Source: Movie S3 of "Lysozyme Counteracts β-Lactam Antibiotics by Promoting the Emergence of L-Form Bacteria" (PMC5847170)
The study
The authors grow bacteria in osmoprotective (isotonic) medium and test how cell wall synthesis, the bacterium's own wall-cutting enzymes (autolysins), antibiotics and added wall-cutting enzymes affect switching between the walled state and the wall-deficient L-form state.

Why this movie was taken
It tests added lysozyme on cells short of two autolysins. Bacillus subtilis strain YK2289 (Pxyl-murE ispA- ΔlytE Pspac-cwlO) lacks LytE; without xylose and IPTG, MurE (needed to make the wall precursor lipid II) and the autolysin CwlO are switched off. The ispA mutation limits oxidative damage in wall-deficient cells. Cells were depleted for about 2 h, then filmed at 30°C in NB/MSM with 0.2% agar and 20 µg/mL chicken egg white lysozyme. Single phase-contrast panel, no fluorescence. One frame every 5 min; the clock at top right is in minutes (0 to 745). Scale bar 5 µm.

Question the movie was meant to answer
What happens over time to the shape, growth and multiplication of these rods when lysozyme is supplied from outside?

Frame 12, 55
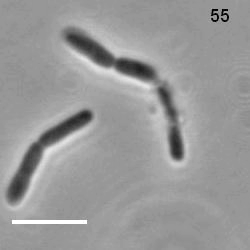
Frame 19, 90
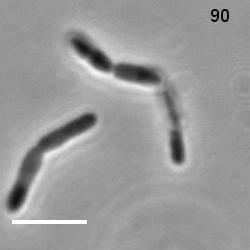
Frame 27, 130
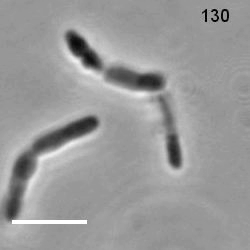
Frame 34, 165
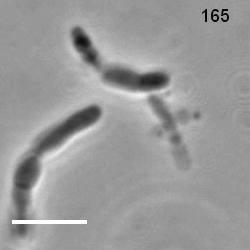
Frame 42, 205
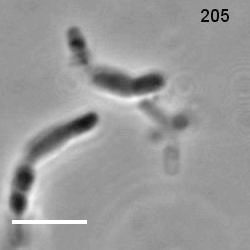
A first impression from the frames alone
Repeated reversible collapse-and-refill pulses confined to single compartments. Seen: compartments darken and shrink within one or two frames and often recover. The first chain cell does so at about 30 min and again at 70 min before lasting contraction at 85 min. The second chain cell's short half does so at about 240-255 min. The pair's inner compartment contracts at 170-180 min and swells again at 245-250 min. The oval's near end pulses at 640, 655 and 690-700 min. Neighbours across a sharp boundary often do not change. Inference: a leak that opens and reseals is the simplest reading, but repeated recovery implies the cell can rebuild its ion gradients and water content. Alternatives are ion-channel opening, loss of membrane potential or cell-wide metabolic stalls. Recurrent pulses of this kind are not explained by the background.

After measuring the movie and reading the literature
Damaged bacteria can shrink suddenly, then refill
In one field of bacteria treated with lysozyme, three cell compartments abruptly became smaller and denser within five minutes and later regained most or all of their size and paleness, one of them twice, but the cause and the need for lysozyme are untested.

What could not be tested comes first: no movie shows this strain without lysozyme, and phase contrast at 5 min intervals says nothing direct about leaks, ions or voltage. Cause and mechanism are open.

The first reader saw compartments darken, shrink and recover. I measured ten dark steps. All darken within one frame, but only four complete the cycle of shrinkage, steady integrated phase signal, paling and regained area. They belong to three compartments: the first chain cell at 30 and 70 min, the near pair member at 190 min and the short half of the second chain cell at 240 min. Full cycles therefore repeat in one of three compartments. In the first chain cell at 30 min, area falls from 768 to 628 px and returns to 794, while the integrated signal is 54.2, 54.8 and 58.1. Lysis of another compartment cuts that signal by almost three quarters, so lost contents would be seen.

Six steps fail. The first cell's third collapse is lasting. At 270 min the area loss was only 1.6 per cent; at 320, 330, 425 and 695 min darkness returned partly or fully but most lost area did not. At 320, 330 and 695 min the integrated signal rose by 6 to 19 per cent, which simple water loss does not predict. At 190 min area returned no faster than the cell was already growing. The inner round compartment lost signal instead of refilling.

Darkening is local where tested: at 190 min the far part of a rod darkens while its other part pales slightly, and at 240 min the neighbouring half is unchanged. The whole field did not jump in focus. Tilt remains possible for the first chain cell, whose pole is blurred and whose length but not width fell.

No other movie gave a secure full cycle, but the search found only two of the four known ones, so this is weak evidence of absence. In mmc4 one rod collapsed without refilling, and the eight hits inspected were escape, rounding or emptying. mmc1, without lysozyme, has ambiguous darkening bulges, which count against a lysozyme requirement.

Escape of small solutes through a brief opening, followed by recovery, remains my best guess at about even odds. The source text searched, Figs 2 and S3, and the S2 file do not report pulses. The nearest paper links membrane damage to condensation and to length oscillations in kanamycin-treated E. coli. What is left as new is small: reversal in three compartments of lysozyme-treated B. subtilis, in one field.

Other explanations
1. Mechanosensitive channel gating versus a resealing lesion: both fit the best explanation and cannot be separated here.
2. Depolarisation or metabolic stall with ion loss: about 15 per cent; untested.
3. Cell tilt or local focus change: about 20 per cent overall, higher for the first chain cell. For: its outer pole is blurred, and at 30 min length fell 14 per cent with width almost unchanged and integrated signal constant, as tilt would give. Against: at 190 min only the distal part of a rod darkened; pole slopes did not fall consistently.
4. Bulk cytoplasm spilled: about 5 per cent for the four full cycles (signal steady); likely for the inner round compartment at 245-250 min.
5. Overlap or piling of material, or escape and budding: about 10 per cent overall, main rival for the oval and for hits in mmc4.
6. Global display or focus artefact: under 3 per cent.

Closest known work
Nearest: PMC8055701 (opened at passages). Membrane damage by kanamycin or ciprofloxacin gives cytoplasmic condensation in E. coli and B. subtilis; kanamycin-treated E. coli show about 20 min length oscillations, read as swell-burst cycles. Same: dense shrinkage, repeats, leak reading. Differs: antibiotic; condensation called irreversible; no lysozyme or osmoprotection. Left as new: condensation that reverses, in 3 compartments of lysozyme-treated B. subtilis, with a sharp internal border at the two events tested.
PMC3869158 (opened at passages): E. coli without main mechanosensitive channels, down-shock, lesions that reseal with partial GFP loss while cells stay phase dark. Differs: imposed shock, seconds.
PMC8372035 (opened at passages): sorbitol-shocked untreated E. coli shrink about 7 per cent and recover. Differs: imposed from outside.
PMC13270295 (opened at passages): wall pores in B. subtilis after teichoic acid depletion; no volume pulses in the passages read.

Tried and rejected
Global focus or brightness artefact: rejected. Bulk leakage for the four full cycles: rejected by steady signal, lysis as positive control. Inner-compartment refill: rejected. My earlier counting of the 270, 320, 330, 425 and 695 min events as recoveries: withdrawn, only their darkness returns fully or partly. First event detector: inspected hits were often budding or rounding. Second detector: 2 of 4 sensitivity, and all 8 inspected mmc4 hits failed as in-place cycles. Tilt: not excluded for the first chain cell. Smooth darkening in mmc2: not a pulse.

